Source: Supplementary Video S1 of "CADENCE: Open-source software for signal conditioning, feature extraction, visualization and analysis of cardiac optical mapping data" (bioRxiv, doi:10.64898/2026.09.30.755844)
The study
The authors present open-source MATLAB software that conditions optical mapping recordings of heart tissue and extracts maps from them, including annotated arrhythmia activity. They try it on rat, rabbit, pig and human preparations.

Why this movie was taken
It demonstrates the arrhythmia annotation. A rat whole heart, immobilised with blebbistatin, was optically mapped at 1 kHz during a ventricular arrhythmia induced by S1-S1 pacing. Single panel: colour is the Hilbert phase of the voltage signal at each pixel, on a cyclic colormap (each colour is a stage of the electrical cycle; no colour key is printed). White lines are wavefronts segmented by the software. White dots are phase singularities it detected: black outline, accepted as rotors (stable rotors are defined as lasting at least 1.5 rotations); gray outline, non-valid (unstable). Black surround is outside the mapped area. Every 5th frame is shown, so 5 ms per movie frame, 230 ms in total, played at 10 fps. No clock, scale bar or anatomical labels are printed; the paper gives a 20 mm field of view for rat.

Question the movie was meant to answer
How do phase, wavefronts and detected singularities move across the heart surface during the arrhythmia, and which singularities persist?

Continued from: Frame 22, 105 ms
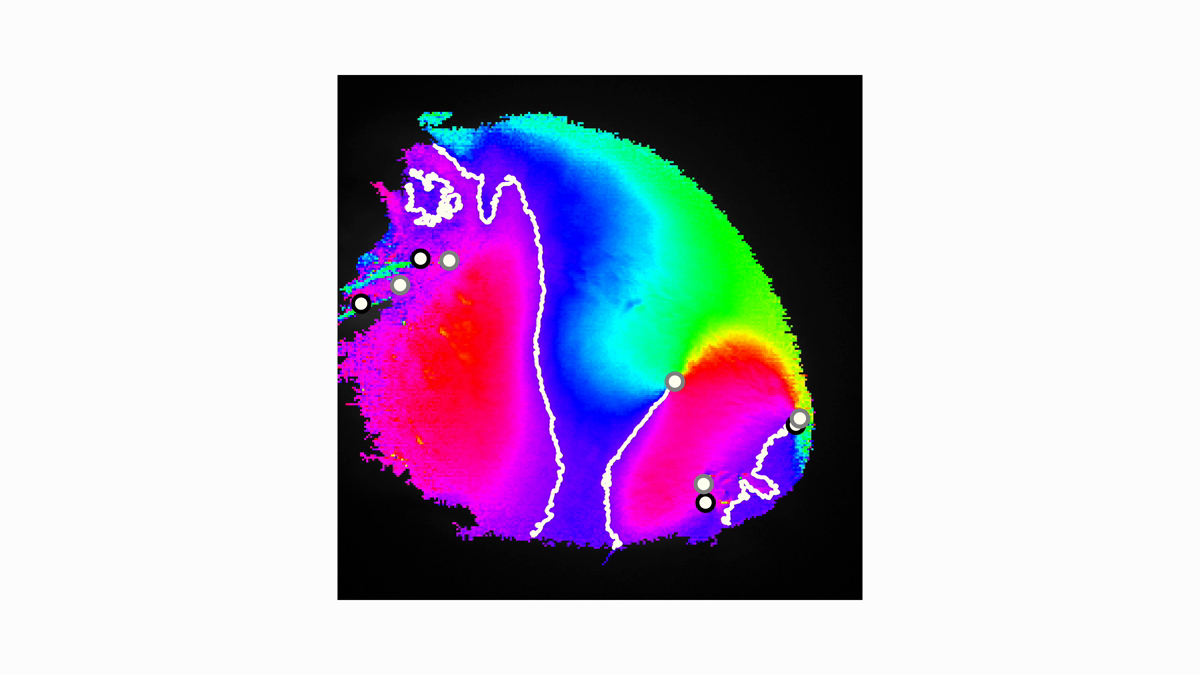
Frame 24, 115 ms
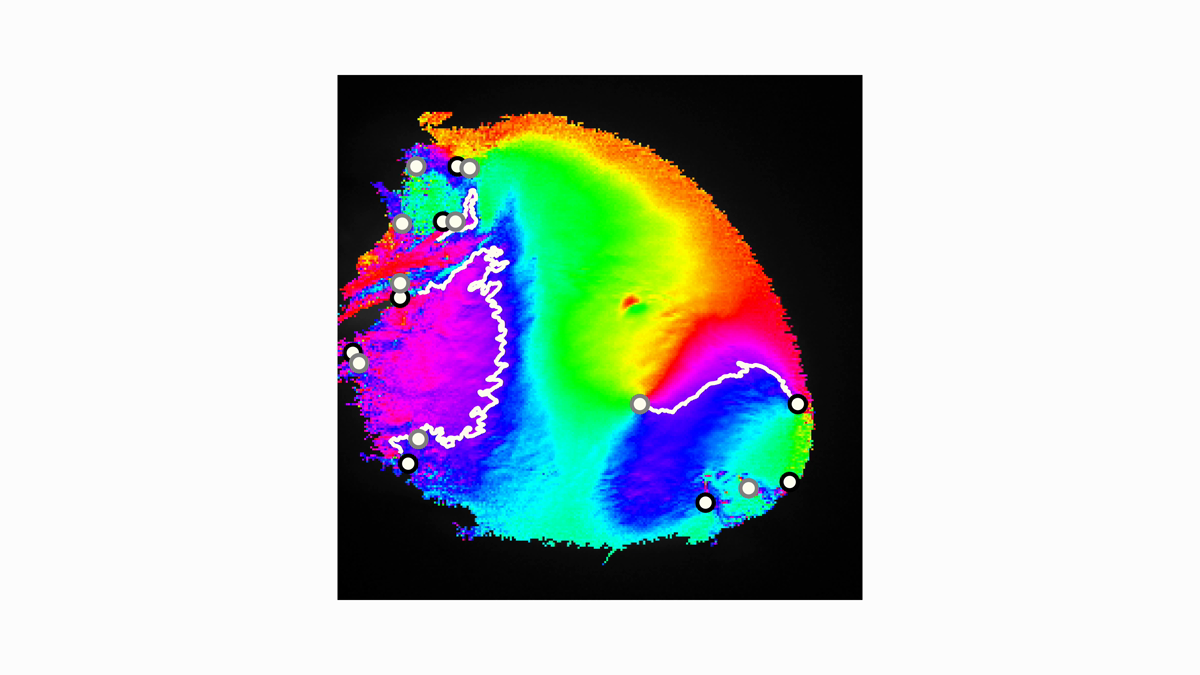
The circuit re-excites the lobe and begins a fourth pass. By 110 ms the arms entering from the lower and outer sides have joined into one front that wraps the unfired lobe between the two pivots. By 115 ms most of the lobe has fired, and a front about 6 mm across bulges toward late-cycle muscle along the outer margin, roughly 35 ms after the last comparable exit. This is stronger support for a figure-of-eight with a shared path through the lobe, although the outer pivot still hugs the edge. The inner pivot shifts about 1.5 mm, mostly away from the lobe toward the ragged side and only partly toward the lower margin. It remains non-valid despite persisting, so rotor acceptance and driving role may not coincide.

The opposite arm creeps along most of its length at about 0.15 m/s, one-third of its mid-surface speed, probably through partly recovered muscle. Its lower end wraps faster around the ragged side. The upper patch fires early again; nearby singularities follow noisy, out-of-phase strips and remain doubtful.

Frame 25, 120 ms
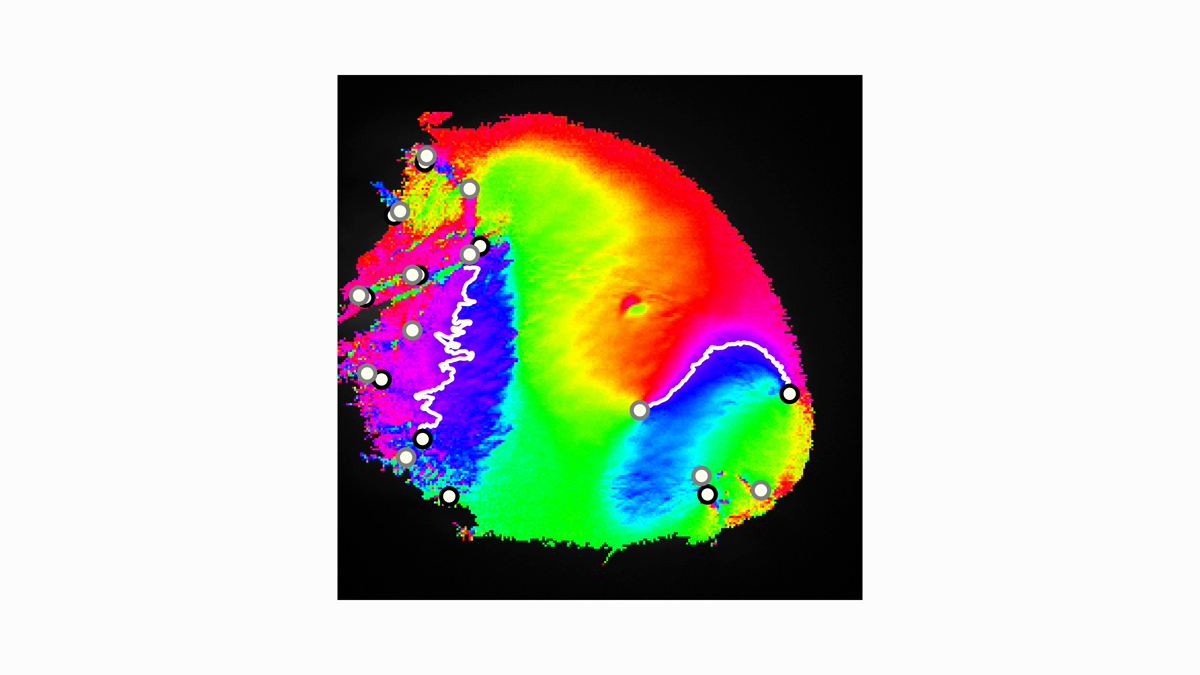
The re-entrant wave leaves the lobe more securely than on the previous pass. Its two pivots stay almost 6 mm apart instead of pinching together, and the front bulges about 0.8 mm toward the outer margin, roughly twice the advance at 80 to 85 ms. That is still only about 0.16 m/s, probably because the curved front must supply current to more muscle ahead, some of it incompletely recovered. The inner pivot barely moves and the outer one slips about 0.5 mm along the edge, so block is not visibly lengthening. Ahead, the outer margin becomes late-cycle and the mid-surface follows, while the outer rim of the lobe is also recovering, probably preparing the next pass.

The opposite arm advances about 1 to 2 mm, faster than its earlier crawl, but becomes jagged and loses front at both ends. A sharp phase step forms behind it, consistent with delayed activation there. The surrounding singularities change places between frames and remain doubtful as rotors.

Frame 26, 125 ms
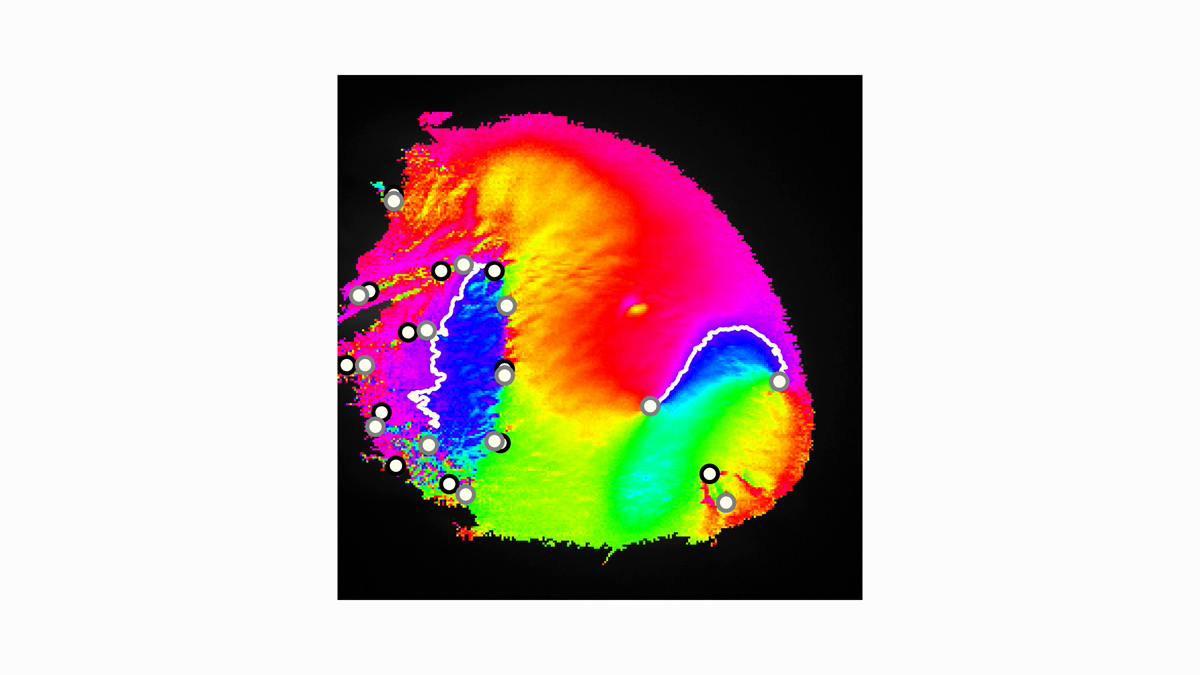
The re-entrant wave is still creeping out of the lobe through a gap that begins to narrow. The crest of its front advances only about 0.6 mm (roughly 0.12 m/s), while its two pivots close from almost 6 to about 5 mm apart. Block may therefore be lengthening slightly again, much less than on the previous pass. The outer pivot's singularity changes from accepted to non-valid although it slips only about 0.6 mm and phase still winds clockwise around it, so its rotor label is not a reliable guide to its role. Ahead, most of the mid-surface joins the outer margin in late cycle, so sodium channels are probably recovering in time for the next sweep.

The opposite arm almost stops, advancing only about 0.2 mm along its upper half and more than about 0.5 mm only in a short middle stretch. Its recently fired band lags as the muscle behind progresses, sharpening the phase step. Paired singularities now line that step, more consistent with delayed activation across a boundary than with new rotors. The upper patch nearly matches its neighbours again, and most of its border singularities vanish.

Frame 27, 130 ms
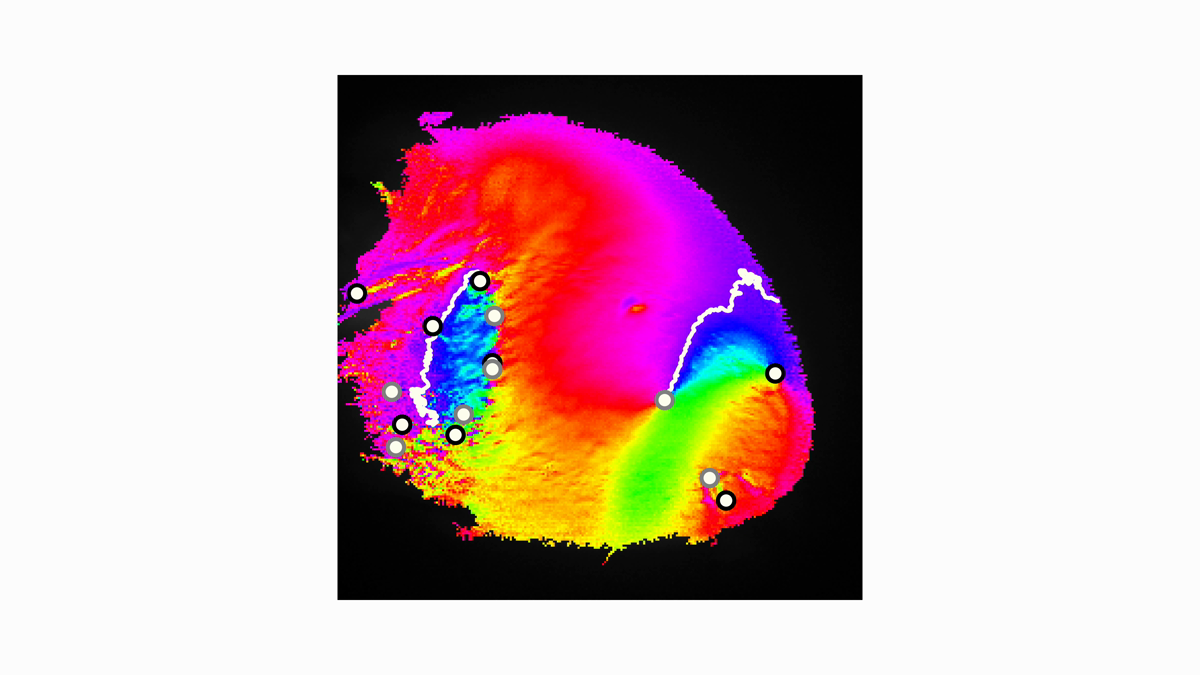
The re-entrant wave breaks out of its slow exit from the lobe and starts its fourth run up the outer margin. The front's leading edge gains 2 to 2.5 mm (apparently 0.4 to 0.5 m/s, several times the previous rate), while its inner flank near the pivot advances under 1 mm. Marginal myocytes ahead are very late in their cycle, so their sodium channels have probably recovered. The ragged crest and shallow phase gradient suggest nearly simultaneous firing too, so deeper excitation could inflate that speed. The inner pivot shifts about 0.6 mm outward, narrowing the gap to just over 4 mm, still much wider than last pass. The outer pivot stays put but regains its accepted label.

The opposite arm stalls along most of its length. The activated band narrows as muscle behind it moves on, while muscle beyond stays late-cycle without visibly firing, consistent with another conduction failure. Several nearby singularities vanish, again suggesting they were not driving rotors.

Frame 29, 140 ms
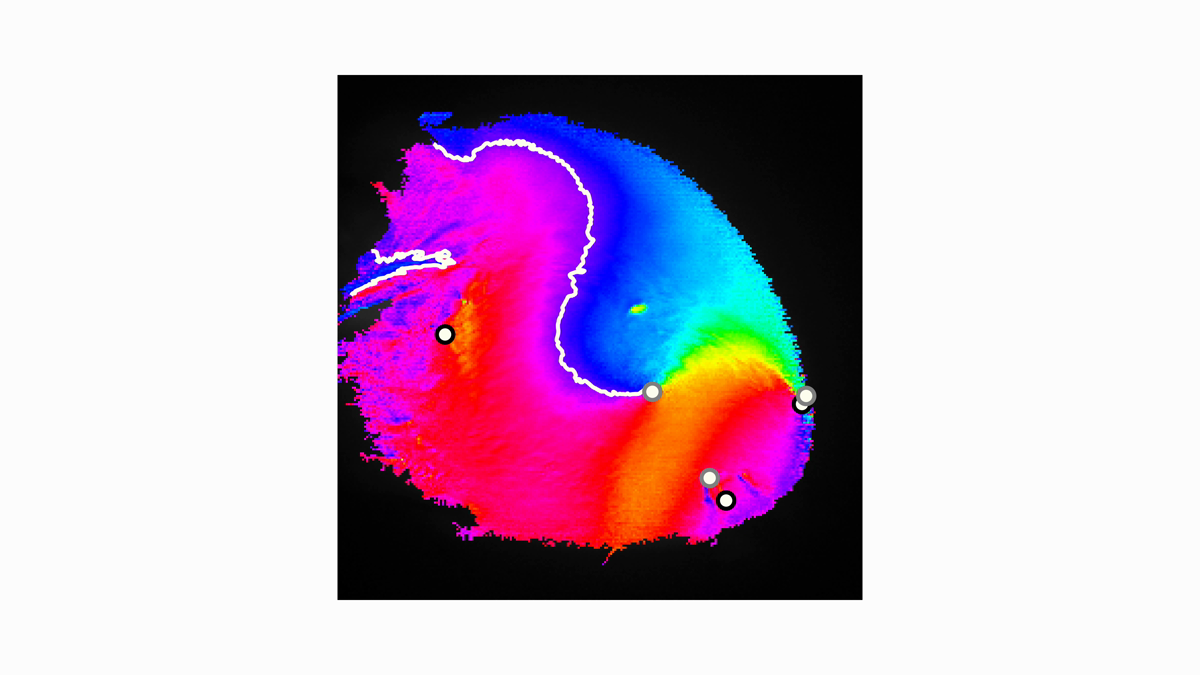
The re-entrant wave runs freely again, swinging counterclockwise around the inner pivot into recovered muscle. By 135 ms the outer end of the front has jumped about 11 mm along the margin. That implies over 2 m/s, too fast for ordinary rat ventricular conduction, so these late-cycle myocytes probably fired almost together, perhaps from deeper layers. The front then crosses the mid-surface at about 0.4 m/s, like the previous pass, and its lower end hooks around the pivot toward the lower margin. The inner pivot wanders under 1 mm per frame and remains non-valid.

The gap did not keep narrowing: the outer pivot slides to the tissue edge, widening the separation to almost 6 mm. The lobe's outer rim approaches activation, again suggesting a clockwise return path.

The opposite front is gone by 135 ms, confirming that it failed. Its lagging band nearly catches up with its neighbours and most singularities there vanish, while narrow strips near the ragged margin fire ahead of the main wave.

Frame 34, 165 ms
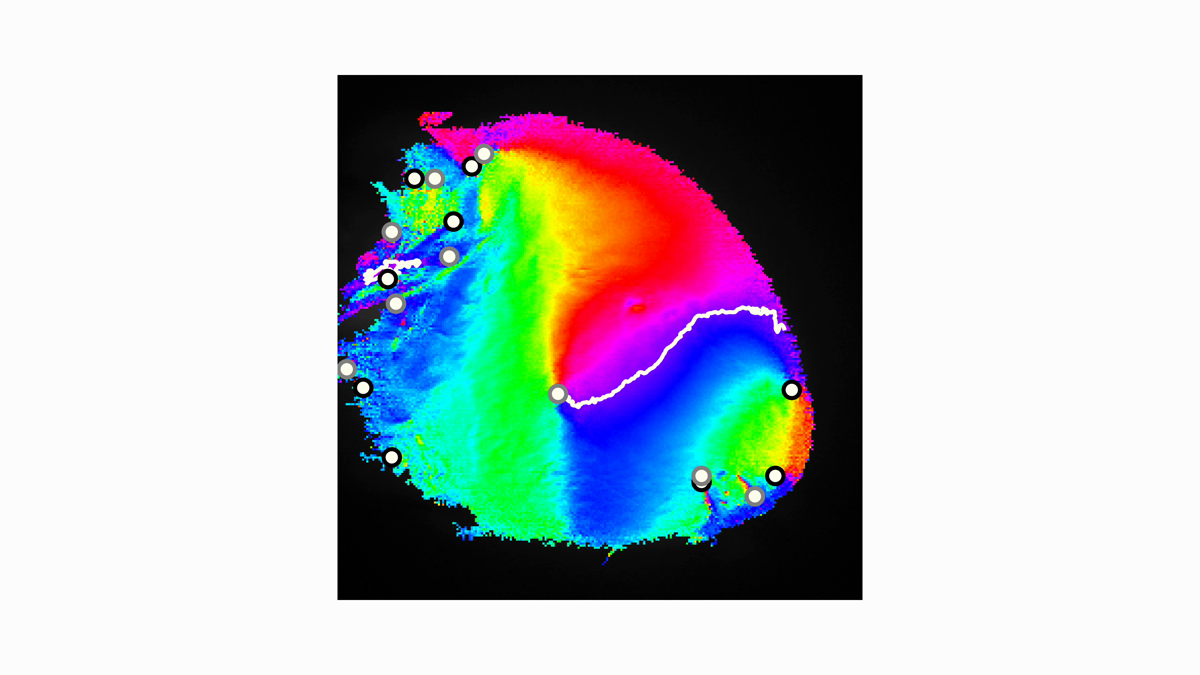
The circuit re-enters the lobe and starts a fifth pass through a wider shared path. The inner pivot shifts about 3.5 mm toward the mid-surface by 155 ms, then nearly holds, while its front turns counterclockwise and reaches the lower margin by 150 ms. A second front has already entered the lobe's outer side at 145 ms and swings clockwise around the outer pivot. This is the clearest figure-of-eight evidence yet, although that front's return route is hidden. The two arms join by 160 ms, and by 165 ms one front spans the roughly 9 mm between pivots, up from 6 mm. A wider, less curved front probably loads its cells less, lowering the risk of block. Late-cycle muscle lies ahead.

Unlike the previous wave, this one activates nearly the whole ragged side by 155 ms, closing around a shrinking island. That muscle had probably recovered longer. Singularities reappearing there still follow patchy phase, and the inner pivot remains non-valid despite its visible role.

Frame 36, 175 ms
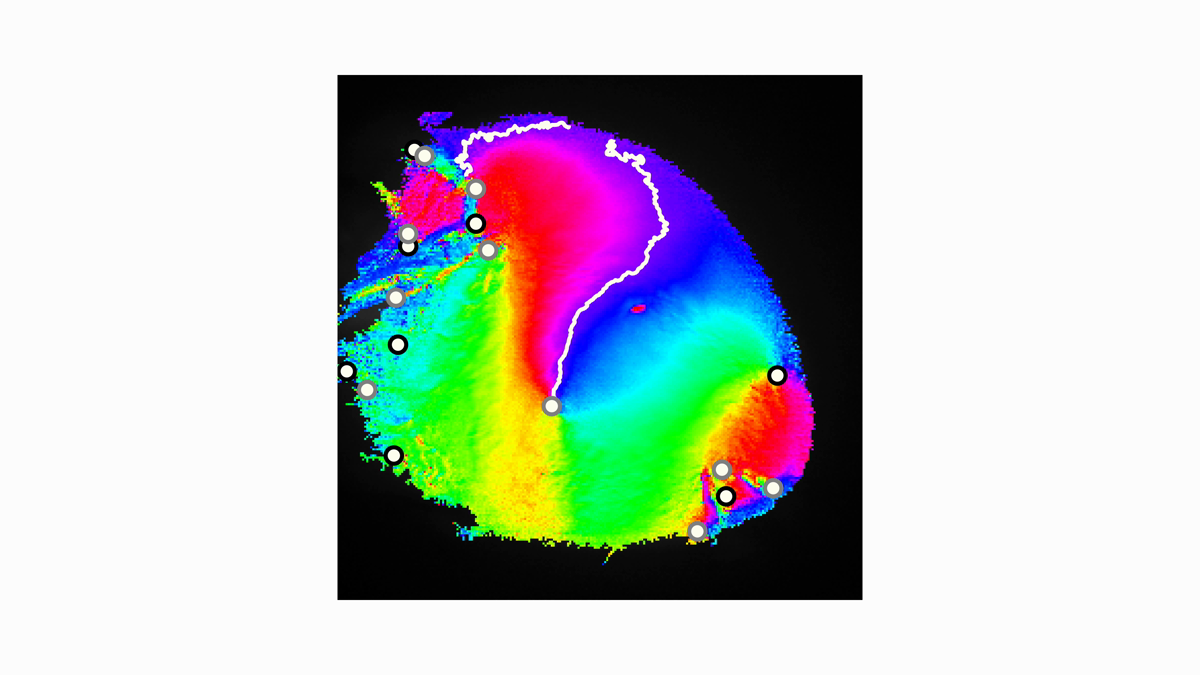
The re-entrant wave makes its fifth run up the outer margin, this time without first narrowing between converging pivots. The inner pivot shifts only about 0.5 mm, then holds, and the accepted outer one stays near the edge more than 8 mm away, so block is not visibly lengthening. The front swings counterclockwise, hardly moving at the inner pivot but crossing the middle at roughly 0.35 to 0.4 m/s, close to earlier passes.

Along the outer margin it covers about 2.5 mm by 170 ms, then activation appears along much of the upper margin within 5 ms. Those myocytes again probably fire almost together, perhaps from deeper layers, about 40 ms after the last such jump. Excitation now flanks the late-cycle mid-surface on two sides.

The lobe's outer rim becomes late-cycle, so a clockwise return path may be reopening. The ragged side recovers from its previous activation, apart from lagging strips. The upper patch becomes late-cycle rather than firing clearly ahead, and its border singularities remain doubtful.

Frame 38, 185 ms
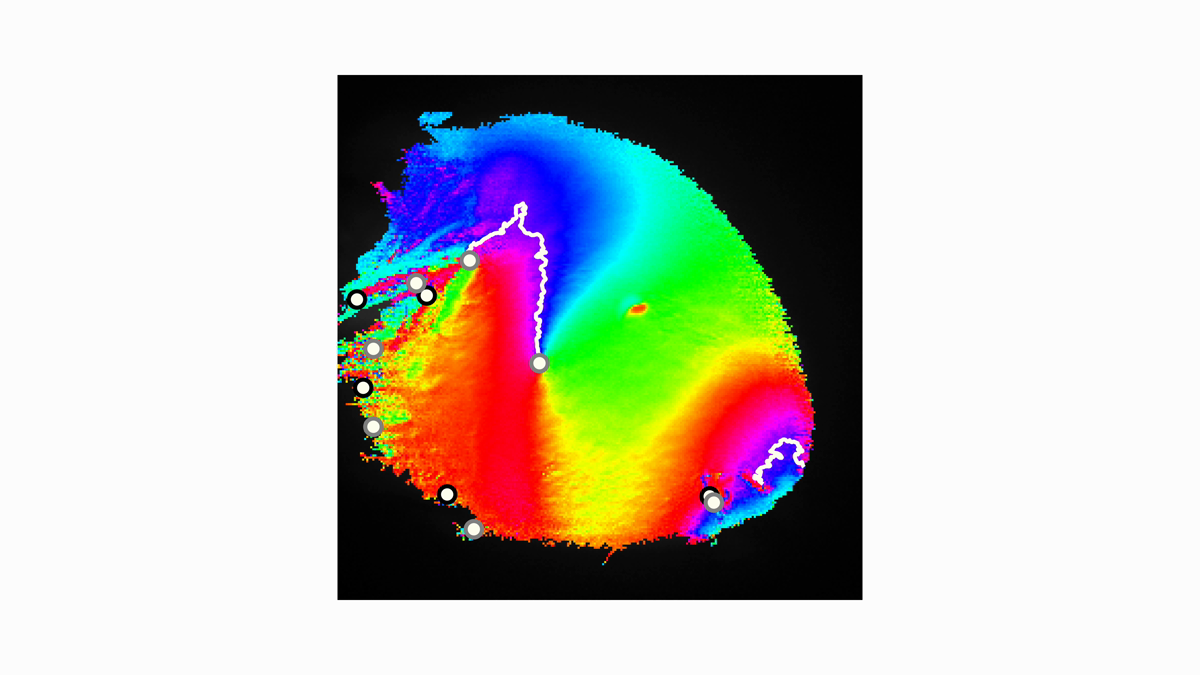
The re-entrant wave closes on the last late-cycle muscle of the mid-surface from two sides. Its upper-margin segments have merged by 180 ms, and the upper patch fires almost with them. The front covers about 3 mm in the first 5 ms, but only about 1.5 mm in the next, probably as it meets less recovered cells. It now hangs between the inner pivot, still non-valid and drifting about 1.7 mm away from the lower margin, and a non-valid singularity at the ragged border. Beyond, the ragged side advances from mid-cycle to late cycle, so a path may be opening.

The lobe begins firing from its outer lower edge, about 40 ms after the last outer entry and before the visible counterclockwise arm arrives. Yet the outer pivot gains an adjacent non-valid singularity at the edge, and both are gone by 185 ms. My figure-of-eight reading therefore weakens: the clockwise core may have left the mapped surface, or unseen muscle may excite the lobe.

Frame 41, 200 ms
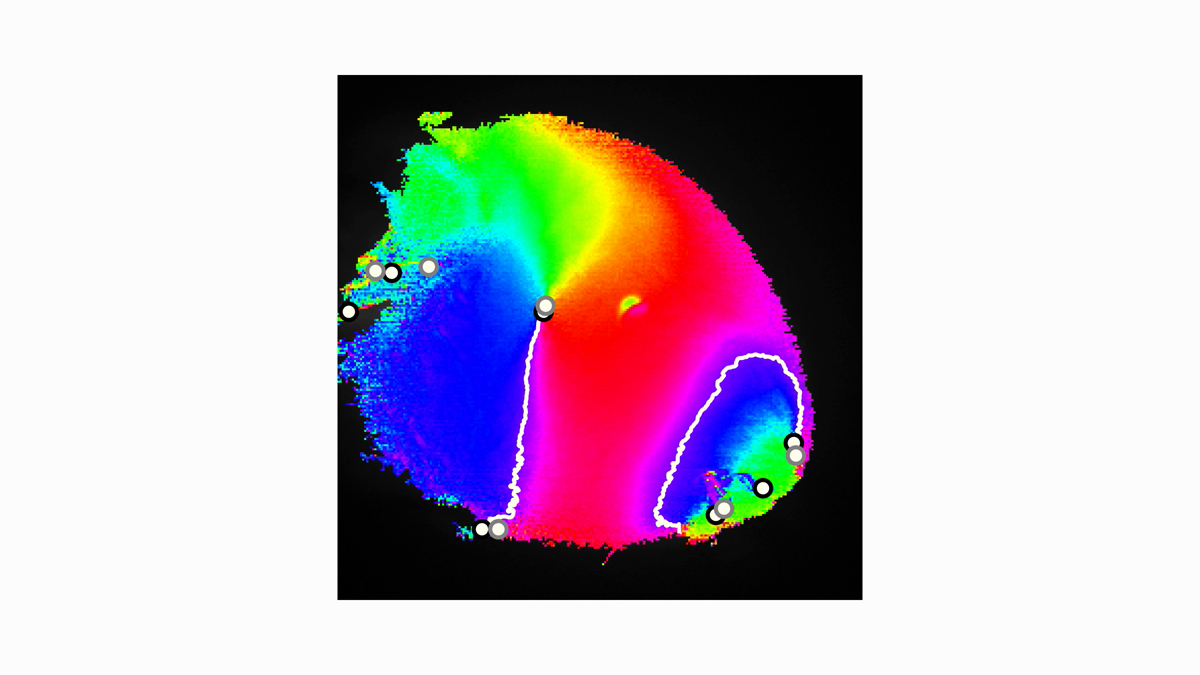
The re-entrant wave completes its fifth sweep around the inner pivot, this time through a ragged side that had recovered. The front shortens until 190 ms. Nearly the whole ragged side, already late-cycle, then fires between about 195 and 200 ms, too uniformly for surface conduction alone, so deeper layers or synchronous recovery probably contribute. The front now runs from pivot to lower margin, facing the lobe. The pivot's drift slows from about 1.1 to 0.2 mm per frame as it settles mid-surface. An accepted singularity overlaps the non-valid one there for the first time since about 85 ms, fitting its long-visible role.

The lobe, meanwhile, is being excited from its outer edge, well before this arm arrives. That wave accelerates from about 0.2 to 0.3 m/s at its crest and spreads faster toward the mid-surface. An accepted outer singularity returns at 190 ms, so the clockwise core is again possible, though unmapped muscle could still be the source. The two fronts are converging across late-cycle muscle and will probably collide.

